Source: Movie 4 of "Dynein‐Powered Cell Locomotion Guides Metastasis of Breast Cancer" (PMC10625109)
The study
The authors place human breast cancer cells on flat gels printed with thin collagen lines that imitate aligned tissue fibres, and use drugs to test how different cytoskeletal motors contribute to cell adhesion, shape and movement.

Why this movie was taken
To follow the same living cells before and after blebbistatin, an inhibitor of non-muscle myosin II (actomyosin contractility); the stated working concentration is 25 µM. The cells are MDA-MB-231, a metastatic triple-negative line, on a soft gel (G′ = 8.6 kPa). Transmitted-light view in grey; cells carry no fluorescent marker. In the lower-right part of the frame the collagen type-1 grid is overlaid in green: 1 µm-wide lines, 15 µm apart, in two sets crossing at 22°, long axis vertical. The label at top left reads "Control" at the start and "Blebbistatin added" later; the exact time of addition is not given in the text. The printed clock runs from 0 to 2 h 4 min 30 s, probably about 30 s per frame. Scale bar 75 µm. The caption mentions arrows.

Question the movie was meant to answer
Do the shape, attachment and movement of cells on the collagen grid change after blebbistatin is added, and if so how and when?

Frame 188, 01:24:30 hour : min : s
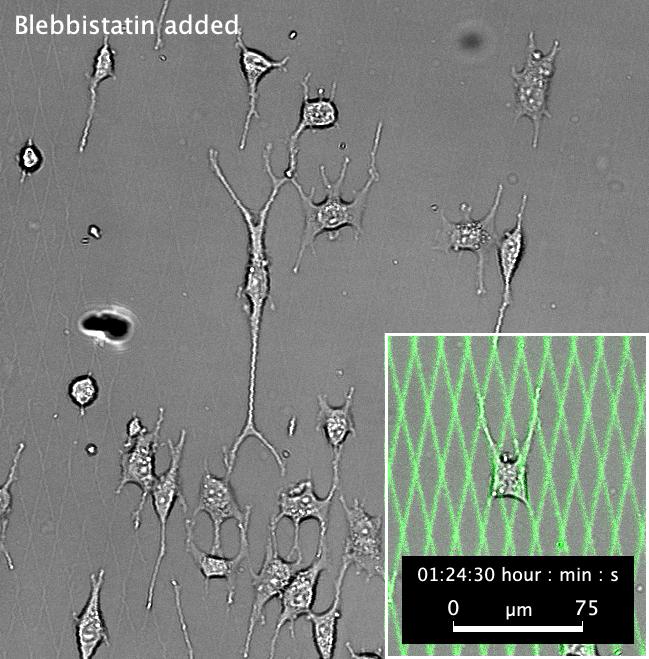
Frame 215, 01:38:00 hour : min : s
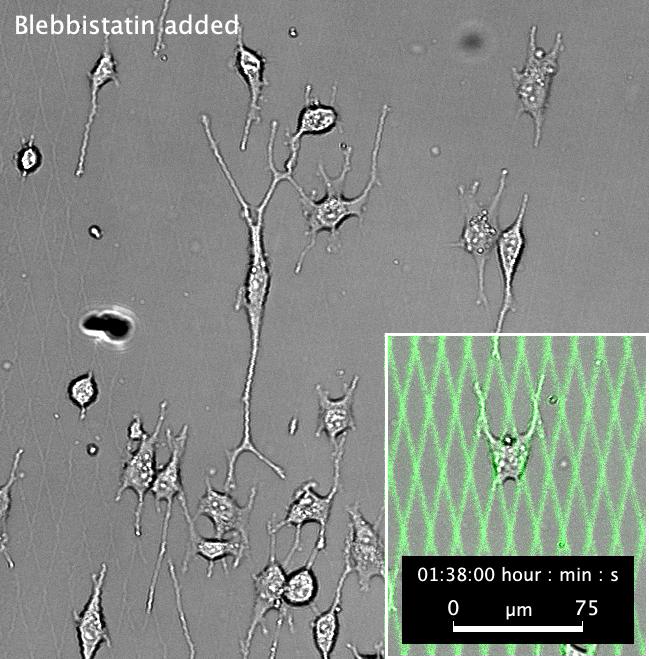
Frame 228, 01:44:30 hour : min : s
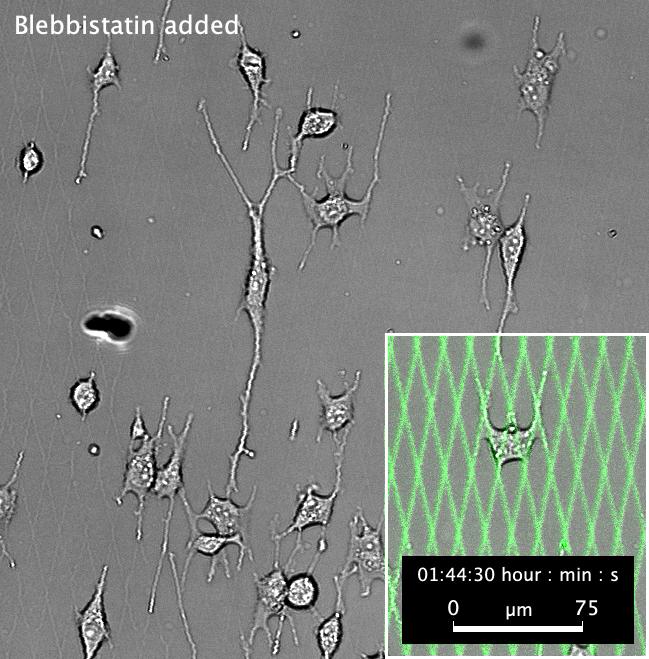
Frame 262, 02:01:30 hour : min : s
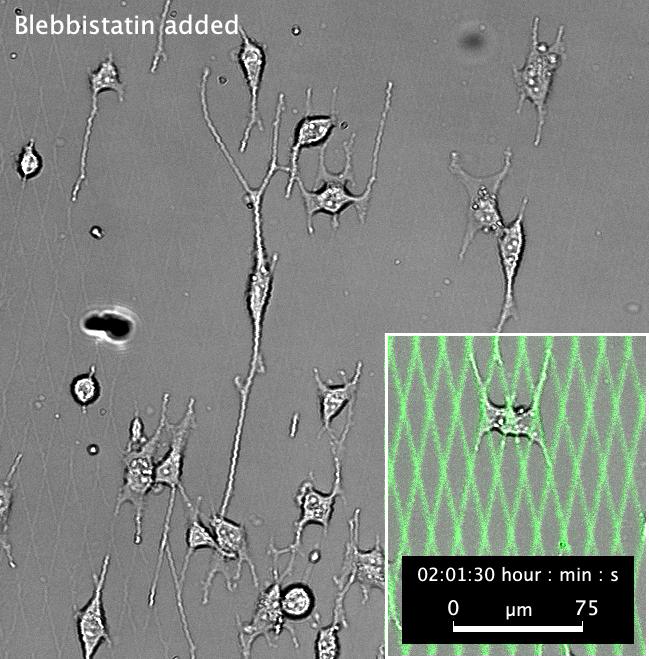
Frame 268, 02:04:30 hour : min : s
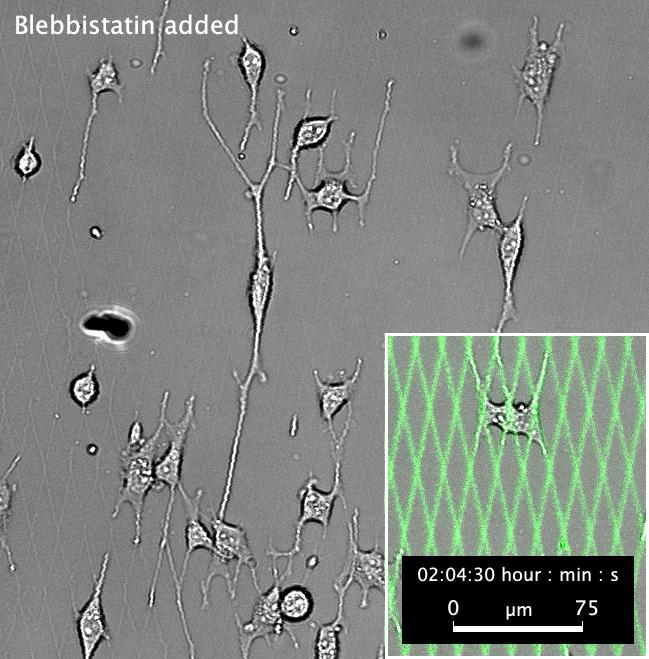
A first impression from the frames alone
An arched bridge between two cells runs off the collagen direction, then seems to part. Seen: processes of three cells meet at one node from about 50 min. From about 1 h 26 min the spindle's arm and the broad cell's left arm form a continuous-looking arch, part of it far more oblique than any printed line. The third cell's process later passes across it, and after about 1 h 53 min the broad cell's side no longer clearly joins. Known: this line has little or no E-cadherin. Inference: an arch lifted off the line direction suggests the two arms hold and pull each other, more than simple overlap, perhaps a nanotube-like tether or weak adhesion.

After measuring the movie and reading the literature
Touching cancer-cell arms form an off-line bridge
In one place in this movie, touching arms of three drug-treated breast cancer cells leave a bridge that runs across, not along, the printed collagen lines; its supposed breaking is not shown, and whether the cells pull on each other there is untested.

Tests that could decide the mechanism cannot be run on this file: no arm is cut, membranes are unlabelled, and there is no z-stack. The one internal test, whether the arch follows the process above it, is mixed.

What is seen is one arch. After blebbistatin, one arm of the central spindle, one arm of a broad cell and the tail of an upper cell meet from about frame 130-150. As the tail shortens, a strand is left joining spindle to broad cell. Its contrast stays above background across frames 188-268, while the empty area below does not. It lies 71-86 degrees from vertical, against about 12 for the printed lines.

Two parts of the first reading need correction. Obliqueness alone does not show pulling: two processes without a partner run 33-40 degrees off vertical. And parting is not shown: the third process crosses and hides the join, while both ends still reach it and line up across it in the last frame. The contrast does weaken there.

Do the cells hold each other? For: strand and upper tip rose at similar rates in frames 160-188 (0.52 and 0.44 um/min). Against: their frame-scale correlation is -0.01, the gap between them later widens from 7 to 11 pixels, and the strand rises again in frames 250-268 while the upper process extends downward. The support comes mainly from three hand-picked episodes in the two other blebbistatin movies opened. In Movie 6 a process tip sticks to a moving neighbour, is drawn sideways, slips off and returns. In Movie 3 a tether between two cells stretches and disappears, and an oblique arm detaches as its cell rounds up. Contacts without such stretching were not counted. None was noticed in four frames of one control movie, where long arms are rare.

The paper shows this same contact in Fig. S3a and one very similar fixed three-cell arch in Fig. S3b, with tubulin in one segment and only phalloidin in the other. The passages I read describe neither. Several figures for other conditions were not opened.

Docking, stretching, breakage and recoil of bridges between cells on fibre networks are already described (PMC9030013), and nanotubes in MDA-MB-231 derivatives (PMC5591308). What remains new is the setting: myosin-II-inhibited MDA-MB-231 cells on a printed grid. That cell-cell tension bends arms off the collagen is a reasonable inference, not a result.

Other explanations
1. Crossing or overlap without attachment (about 20%). For: unlabelled grey image; the third process later passes across and the strand hardly moves; no frame-scale coupling. Against: a near-horizontal free strand has no printed line to follow, and drawn-out contacts are seen in Movies 3 and 6.
2. One cell's own web or branch, with the partner incidental (about 15%). For: the spindle makes arches with holes by itself at f110-130; unpartnered processes run 33-40 deg off vertical. Against: the strand ends at another cell's arm for about 40 min.
3. Open-ended tunnelling nanotube: untestable here. In the Fig. S3b arch (1 fixed image) one segment contains tubulin and the other shows only phalloidin, compatible with abutting processes; not a test.
4. Drift, focus or frame artefact: excluded for the strand's presence.
5. Parting of the bridge: not supported; crossing by the third process explains the look.

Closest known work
Nearest: PMC9030013 (opened): mesothelioma cells on aligned and crosshatched nanofibres; contact, docking of protrusions, stretching as cells move apart, breakage and elastic-like retraction; thick nanotubes contain microtubules. Left as new: only the setting (myosin-II-inhibited MDA-MB-231 on a printed collagen grid) and one three-cell arch.
PMC5591308 (opened): MDA-MB-231 derivatives form suspended nanotubes that carry calcium signals. Same line; glass, thin tubes, no blebbistatin in passages read.
PMC6244288 (opened): blebbistatin turns MDA-MB-468 cells dendritic on collagen grids; free edges arc between adhesions. Same assay type; intercellular bridges not found in passages read.
PMC7511357 (opened): protrusions bridge non-adhesive gaps; blebbistatin with Y-27632 lets cells reach more stripes. Single-cell gap bridging.
Search results only, not opened: PMC5893312, PMC7374753, PMC11426248, PMC10711657.

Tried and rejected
Placing the arch relative to extrapolated grid lines: phase fits in cell-poor patches were no better than control frequencies, dropped. Obliqueness alone as evidence of pulling: rejected, unpartnered processes run 33-40 deg off vertical. Frame-scale coupling of tip and strand: none, r = -0.01. Upper process as steady driver of the strand: contradicted in f188-230 (gap 7 to 11 px) and f250-268. Free-path negative control: invalid. Parting after 1 h 53 min: not supported. Counting bridges, treated versus DMSO: not done; long arms are rare in DMSO and would confound it.

